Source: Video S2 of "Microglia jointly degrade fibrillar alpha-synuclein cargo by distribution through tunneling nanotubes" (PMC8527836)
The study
The authors give primary mouse microglia recombinant human alpha-synuclein fibrils, the protein that aggregates in Parkinson's disease and related disorders, and study how the cells, singly and as a population, handle this material.

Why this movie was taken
It is part of the in vitro time-lapse description of living microglia exposed to fluorescently labelled alpha-synuclein fibrils. It is one grey-scale panel; the paper's legend says the alpha-synuclein aggregates are shown in black and refers to an upper and a lower cell. No separate membrane or cell marker is named for the movie; matching brightfield recordings are in a figure. The file has 18 frames of 182 by 104 pixels. Frame interval, total duration and scale are not given for the movie, and no clock is visible in the two frames seen. Unsure: two in vitro movies (S1 and S2) have nearly identical legends; file order suggests S2, but S1 is possible.

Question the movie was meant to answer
Where is the labelled alpha-synuclein in neighbouring microglia, and does its position change over time?

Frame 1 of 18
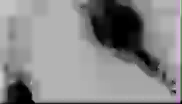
Microglia, the brain's resident phagocytes, bind fibrillar alpha-synuclein at their surface, engulf it and pass it through endosomes to lysosomes. Assembled fibrils resist proteolysis, so other work finds that a heavy load lingers and stresses the cell. The study asks whether neighbouring microglia share this burden; other microglial work describes cargo moving along thin, actin-based intercellular bridges. This movie tests whether labelled fibrils stay where they are or shift within and between cells.

The upper microglia already appears heavily loaded: alpha-synuclein fills a large, rounded mass, probably the soma with many crowded endolysosomes, although the saturated signal hides single vesicles. The cell also seems to hold cargo in a tapering process, where a dense elongated deposit sits at the base and smaller, separate deposits lie farther out along a fainter band. That pattern would fit packets in a process, but fibrils stuck to the outer surface would look similar. A second dense deposit, cut off by the field edge, probably marks the lower microglia, so that cell may carry fibrils too.

No continuous labelled bridge joins the two deposits, and the process points away from the second one. Without a membrane marker, an unlabelled contact remains possible, and one frame cannot show transport or its direction.

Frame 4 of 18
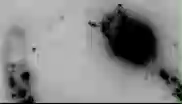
The upper microglia is moving bodily and rearranging its alpha-synuclein load. Its soma and small trailing protrusion advance toward the cargo-bearing process by nearly half a soma width in three frames. The lower cell's cropped deposit does not keep pace, so drift of the whole field cannot explain all of this, although no fixed landmark is clear enough yet to measure drift. Actomyosin-driven crawling would be the usual engine. The dense signal first runs unbroken into the process, then thins at the neck, leaving separate deposits farther out. That suggests packets moving outward or left in the process as the cell reshapes, though fibrils on its surface could still look similar.

At the opposite end, a paler lobe holds separate deposits, and two short labelled projections reach out, probably small membrane extensions.

The lower microglia's solid deposit now appears as several discrete clumps, plausibly endolysosomes spreading apart, though heavy early compression may have merged them. A small punctum lies just outside this group, in an unseen extension or free. No labelled bridge joins the cells, so transfer is not shown.

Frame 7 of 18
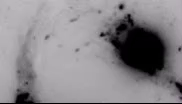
The lower microglia is elongating and sorting its load. A faint tapered process lengthens on the side facing away from its dense alpha-synuclein, while the clumps gather and withdraw toward and past the field edge. A few small puncta remain along the band. The punctum beside the cell drops back with the clumps, so it was probably attached. Polarising cells often carry their endolysosomes with the cell body, which could explain this, though compression may have hidden part of the process earlier.

The upper microglia keeps its overloaded mass, but the adjoining lobe resolves into separate clumps as the whole cell shifts. Faint specks lying away from both cells, first readable here, drift the same way but only about half as far as the soma, so the cell is truly crawling on top of a drifting field.

Small, faint puncta now dot the gap between the cells. They do not all follow the drift, and by frame 7 three lie in line with the labelled tip that projects from the upper cell's lobe. They could ride in thin, unseen extensions or be free fibrils. None can be followed from one cell into the other, so transfer remains unshown.

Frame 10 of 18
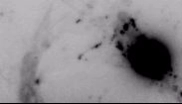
The upper microglia appears to shed cargo from its lobe onto a thin strand. The lobe's dense labelled tip disappears as a similarly dense punctum appears just off the lobe, on the line of puncta already pointing from it. That punctum and another farther out draw into one streak, then pull apart again while a thin labelled thread still joins them. This weakens the idea that these are loose fibrils, and suggests cargo in or on a thin extension. It could be an actin-rich bridge or a retraction fibre, since the upper soma is still crawling away at about the same rate as the field drifts. The match of tip to punctum rests on one jump between frames, so its origin is probable rather than followed. The strand reaches neither cell visibly, so transfer is still unshown.

The upper cell's clumps separate into rounder bodies, probably endolysosomes, without visibly reducing its load. One deposit beyond the lobe blurs and fades, more likely leaving focus than being digested.

The lower microglia's dense clumps have left the field, so its paler band does not mean clearance. A new punctum appears at its side facing the neighbour, but no path from the strand is visible.

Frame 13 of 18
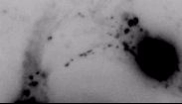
The two microglia now appear to be joined by an alpha-synuclein-bearing bridge, with cargo shifting both ways along it and ending nearer the lower cell. The far punctum first closes up toward the upper cell, then the strand becomes a chain of small puncta running back almost to that cell's lobe. A faint thread briefly extends from its far end to a punctum at the lower cell's flank, then can no longer be seen, through breakage or loss of focus. The leading end of the chain then advances by about a quarter of a soma width. Field drift runs slightly the other way, and the upper soma moves only with that drift, so neither drift nor a retreating upper cell explains the advance. Active transport in a thin, probably actin-based tube is plausible; stretching by the lower cell or fibrils sliding on the surface also fit, and the similar puncta may be confused between frames. A purely passive retraction fibre is less likely.

At the strand's root, dense clumps merge into a cord reaching the soma, perhaps feeding cargo outward.

The lower microglia's large clumps reappear from the field edge, probably its own endolysosomes returning, since they are too large to have come from these puncta. The flank punctum ends just inside the cell's broadened outline. It was already beside this cell before the thread touched it, so it may be the lower cell's own cargo.

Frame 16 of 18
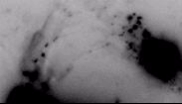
Alpha-synuclein is now converging on the lower microglia along two paths, and one gives the best evidence yet for entry. On the original bridge, the puncta first bunch into a compact streak without advancing. The streak then moves toward the lower cell at about constant length, while puncta near the upper cell barely shift. That favours a packet carried along the tube over stretching, though sliding on its surface still fits. The packet ends as a pale smear beside the lower cell's flank, so focus loss hides whether it entered.

On the second path, a fainter strand arcs in from the upper cell's side. A punctum that lay outside the lower cell's process seems to move into it, and others follow in file, heading toward the clumps. Uptake is plausible, but they could lie on top of the cell or be its own endolysosomes.

The lower soma moves into view and its clumps coalesce beside it, probably as the cell body advances. The upper cell's lobe divides its load into smaller bodies, yet its soma stays saturated, so no relief can be measured.

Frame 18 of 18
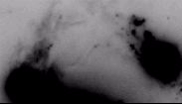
The lower microglia is advancing over its own cargo, so the alpha-synuclein it carried can no longer be told apart from anything that arrived. Its saturated soma broadens into view, well beyond the small field drift, while the clumps ahead of it stack at the base of the process and then merge into the soma signal. The process breaks into blurred folds, probably ruffling membrane. The file of puncta disappears between frames, perhaps gathered into those clumps or out of focus, so the entry proposed earlier stays unproven.

The bridge persists as a thin thread reaching almost to the lower cell, now kinked, as if slackened. A punctum near the upper cell holds its place. The one ahead of it seems to draw back slightly and then stay put, while a third, faint punctum shows between them for one frame. Slack in the thread could cause such small shifts as well as reversed transport, and no further net flow toward the lower cell can be seen.

The upper cell's lobe gathers its many bodies into fewer, larger clumps, through fusion or crowding, reversing the earlier subdivision. The movie supports cargo movement between the cells, but not completed transfer or relief.

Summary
Microglia engulf fibrillar alpha-synuclein and carry it in endolysosomes, where assembled fibrils resist digestion. Here two already loaded cells stay motile and rearrange that cargo. No frame interval is given, so times are frame numbers.

In frames 1–4 the upper microglia has a saturated soma and deposits along a process, though heavy compression hides detail. By frame 7 its adjoining lobe resolves into clumps, probably endolysosomes, the lower cell has a long faint process, and puncta dot the gap between them. By frame 10 the lobe has probably shed its labelled tip onto a strand that other puncta share. Between frames 10 and 13 the strand becomes a beaded bridge from near the upper cell's lobe, briefly reaching the lower cell's flank. By frame 16 a packet has moved toward the lower cell, and puncta in a second file lie over its process. By frame 18 the lower soma has advanced over its clumps, while a thin, kinked bridge remains. The upper soma crawls until about frame 11, then moves only with the drifting field. Actin-based transport is plausible but untested.

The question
The movie answers this partly. Labelled alpha-synuclein lies in both somata, in clumps and processes beside them, and in small puncta between the cells. Its position clearly changes: the upper lobe's clumps rearrange (frames 7, 10, 16 and 18), and puncta become aligned on a strand and shift along it (frames 7–16). The whole field drifts by only one to two pixels per frame, whereas the bridge cargo covers up to about a quarter of a soma width in one frame, against the drift.

Delivery into the lower cell is not shown. The best candidates, a flank punctum around frame 13 and the file of puncta around frame 16, could lie on top of that cell or be its own endolysosomes. Its larger signal in frame 18 reflects a soma entering the field, not measured gain, and saturation prevents any estimate of the upper cell's loss.

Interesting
1. Bridge cargo does not flow steadily: its leading end draws back (frames 10–11), advances (11–13), pauses (13–14) and advances again as one packet of constant length (14–16). This could mean bidirectional motor transport or a tether tightening and slackening. Confidence is moderate for the advance and low for the reversal, since puncta may be confused between frames. Faster volumetric imaging with membrane, actin and microtubule markers, plus acute cytoskeletal inhibitors, would test it.

2. The upper lobe's clumps divide into many small bodies by frame 16, then gather into fewer large ones by frame 18. Endolysosomes may be undergoing fission and fusion, or merely dispersing and crowding. The regrouping is fairly sure, its mechanism is not. LAMP1 imaging with photoactivated lysosomal content would separate mixing from clustering.

3. The lower cell's clumps leave the field, return and join its advancing soma (frames 7–18), so cargo may follow cell polarity rather than degradation. Confidence is moderate, because the cell is cropped, though the shifts exceed the measured drift. Wider-field tracking with nuclear, centrosome and lysosome markers, with and without dynein inhibition, would test this.

